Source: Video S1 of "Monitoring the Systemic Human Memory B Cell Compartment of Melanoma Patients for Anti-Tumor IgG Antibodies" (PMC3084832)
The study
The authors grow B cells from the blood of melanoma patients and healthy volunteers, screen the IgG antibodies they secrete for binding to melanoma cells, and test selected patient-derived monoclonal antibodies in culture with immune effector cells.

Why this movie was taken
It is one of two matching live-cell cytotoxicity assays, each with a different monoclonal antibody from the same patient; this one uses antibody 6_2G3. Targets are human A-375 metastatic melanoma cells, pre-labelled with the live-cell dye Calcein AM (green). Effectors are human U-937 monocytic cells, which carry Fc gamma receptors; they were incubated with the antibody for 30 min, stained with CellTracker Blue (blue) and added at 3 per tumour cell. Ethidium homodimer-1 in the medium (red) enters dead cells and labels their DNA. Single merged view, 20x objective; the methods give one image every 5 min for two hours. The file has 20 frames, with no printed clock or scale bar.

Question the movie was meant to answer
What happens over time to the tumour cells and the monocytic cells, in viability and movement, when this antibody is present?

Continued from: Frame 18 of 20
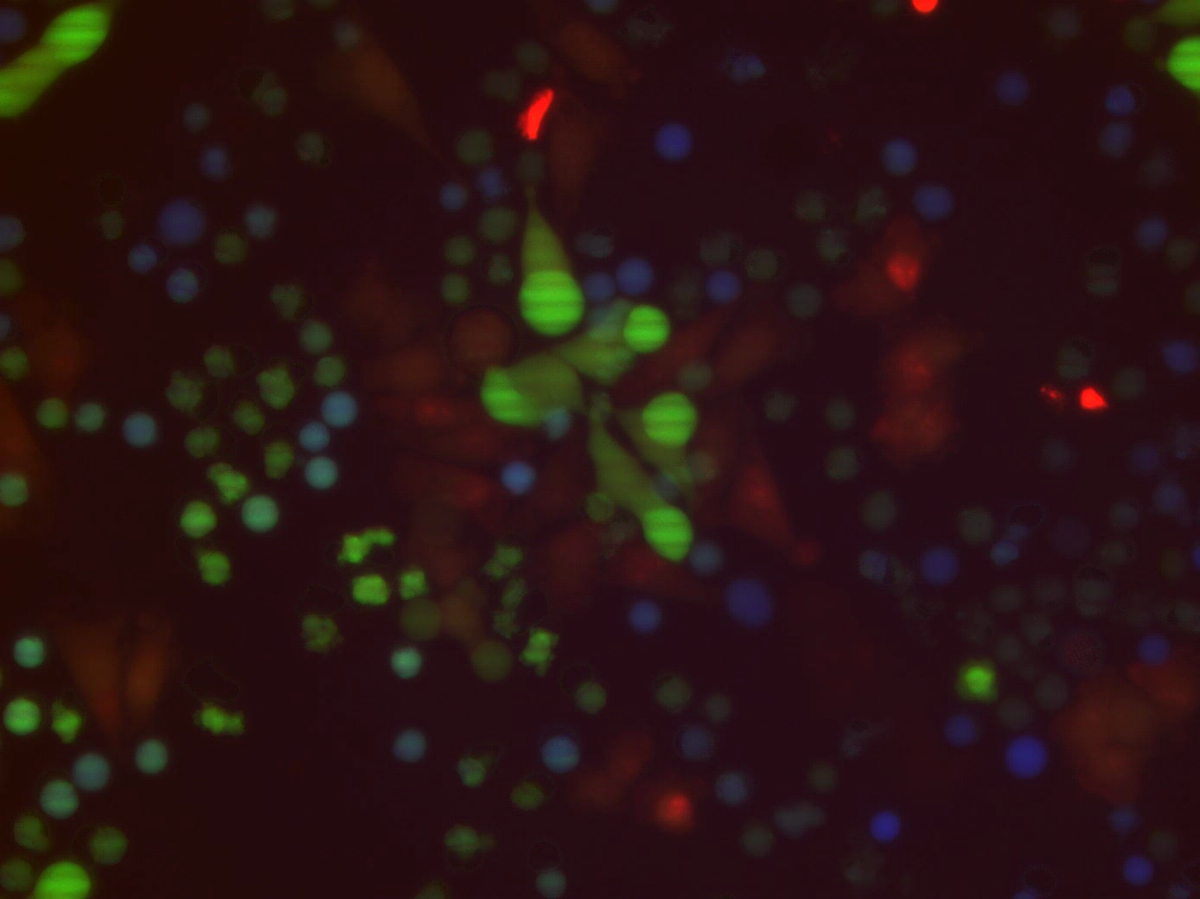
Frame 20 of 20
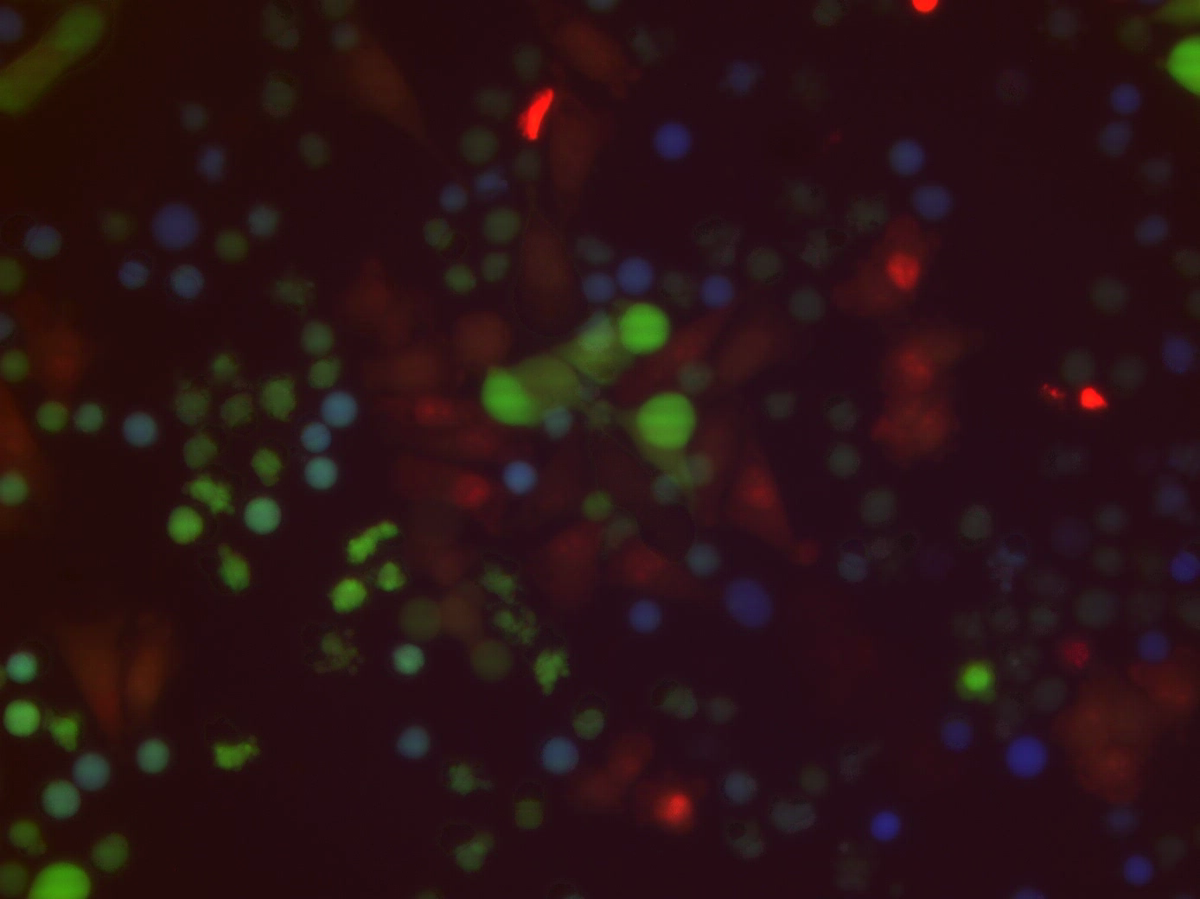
The last intact melanoma cells are reaching rupture by the same route. The upper colony cell's sphere swells once more, then bleb and body empty together by the final frame, leaving a faint ethidium ghost. The bulging cell in the lower colony empties at the same time. The upper-left corner cell has lost much of its calcein but not all, so it is probably caught mid-leak. Only about five tumour cells still clearly hold calcein, and the colony survivors' spheres are still enlarging. Ethidium also sharpens in the nuclei of earlier ghosts.

The U-937 cell beside the lower-right ghost now stains clearly with ethidium, strengthening my earlier reading that effectors can lyse too. Roughly two thirds of the initially bright U-937 cells have now lost most of their CellTracker Blue, while others have barely dimmed; with little ethidium, this looks more like dye export or leak than widespread lysis. Some lobed cells below the colony become granular and seem to break up, favouring blebbing or death over crawling alone.

In the matching movie with a non-melanoma antibody, most tumour cells still hold calcein at this frame, and only about eight empty, mostly in the last three frames. The antibody therefore probably hastens death here, but a slower stress common to both cultures, such as phototoxicity, could still contribute. Little convergence on targets leaves the mechanism open; an effector-free culture would test it.

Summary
A patient antibody could link melanoma antigens to Fc gamma receptors on monocytic cells and so trigger killing; this movie shows widespread melanoma lysis but not that link. Times assume 5 min per frame. At 0 min (frame 1), nearly all A-375 cells hold calcein and stay spread, though many carry small blebs. By 15–30 min (frames 4–7), blebs become stable, swelling spheres, as expected if the membrane detaches from a cortex that cannot repair itself. Some lower colony cells leak slowly. Whole cells begin to lose calcein abruptly at 40–45 min (frames 9–10), and rupture peaks around 60–70 min (frames 13–15) at five or six cells per frame. By 95 min (frame 20), nearly forty have emptied and only about five tumour cells clearly hold calcein. The ghosts mostly keep their outlines, and ethidium gradually concentrates in several nuclei, consistent with lytic rather than classical apoptotic death. U-937 cells stay mostly round and dispersed. Roughly two thirds of those that began bright lose most of their CellTracker Blue, usually without ethidium; some probable U-937 cells become lobed, a few break up, and one stains with ethidium.

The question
The movie answers partly. It is clear about tumour viability: most melanoma cells bleb, swell and lose membrane integrity (frames 7, 10, 13, 15 and 20). They barely migrate; their main movement is blebbing. Most U-937 cells shift little and do not visibly converge on targets. Some probable U-937 cells become lobed and shift (from frames 9–10), and one becomes ethidium-positive (frames 18–20). The matching movie with a non-melanoma antibody from the same patient supports a role for 6_2G3: its melanoma cells also start with small blebs, but most still hold calcein at frame 20. About eight empty abruptly there, mostly in frames 18–20, so a slower shared stress such as phototoxicity may add to the damage. CellTracker Blue fades unevenly there too, so effector dye loss is not a sign of 6_2G3 action. That is one field per antibody, with different display settings. Neither movie shows whether effector contact, soluble factors or the antibody alone kills; effector-free, antibody-free and low-light cultures would.

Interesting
1. Melanoma blebs persist and merge or give way to one or two dominant spheres before many ruptures. This could mean cortical failure plus swelling, from ATP loss or calcium overload; in other cells under ATP loss or oxidative stress, cytoskeletal disruption and swelling cause blebbing and then rupture [PMC3513597]. I am confident of the sequence, unsure of the cause. Test with actin, calcium and ATP reporters, osmotic protectants, and inhibitors of caspases and necroptosis.

2. Rupture is abrupt in most cells but staggered across the field, including separated cells and adjacent pairs. A shared damage threshold is likely; harm between neighbours is possible. Similar abrupt losses begin late in the non-melanoma antibody movie, so 6_2G3 may bring forward a death that imaging or culture stress can also cause. I am moderately sure. Test with faster imaging, graded light doses, unilluminated fields and sparse versus dense cultures.

3. Many U-937 cells gain weak calcein and lose CellTracker Blue, starting before tumour lysis, while others keep nearly all their blue. Uniform bleaching does not explain cells that differ so much side by side. Residual calcein AM uptake with uneven export or leak of the blue dye is my best guess; early uptake of tumour material seems less likely. The lobed cells left of the colony could then be activated, motile or dying. I am sure of the signals, less of cell identity or mechanism. Test with CD45, annexin V, a protein-bound tumour label, transporter inhibitors, extra washing and Fc receptor blockade.

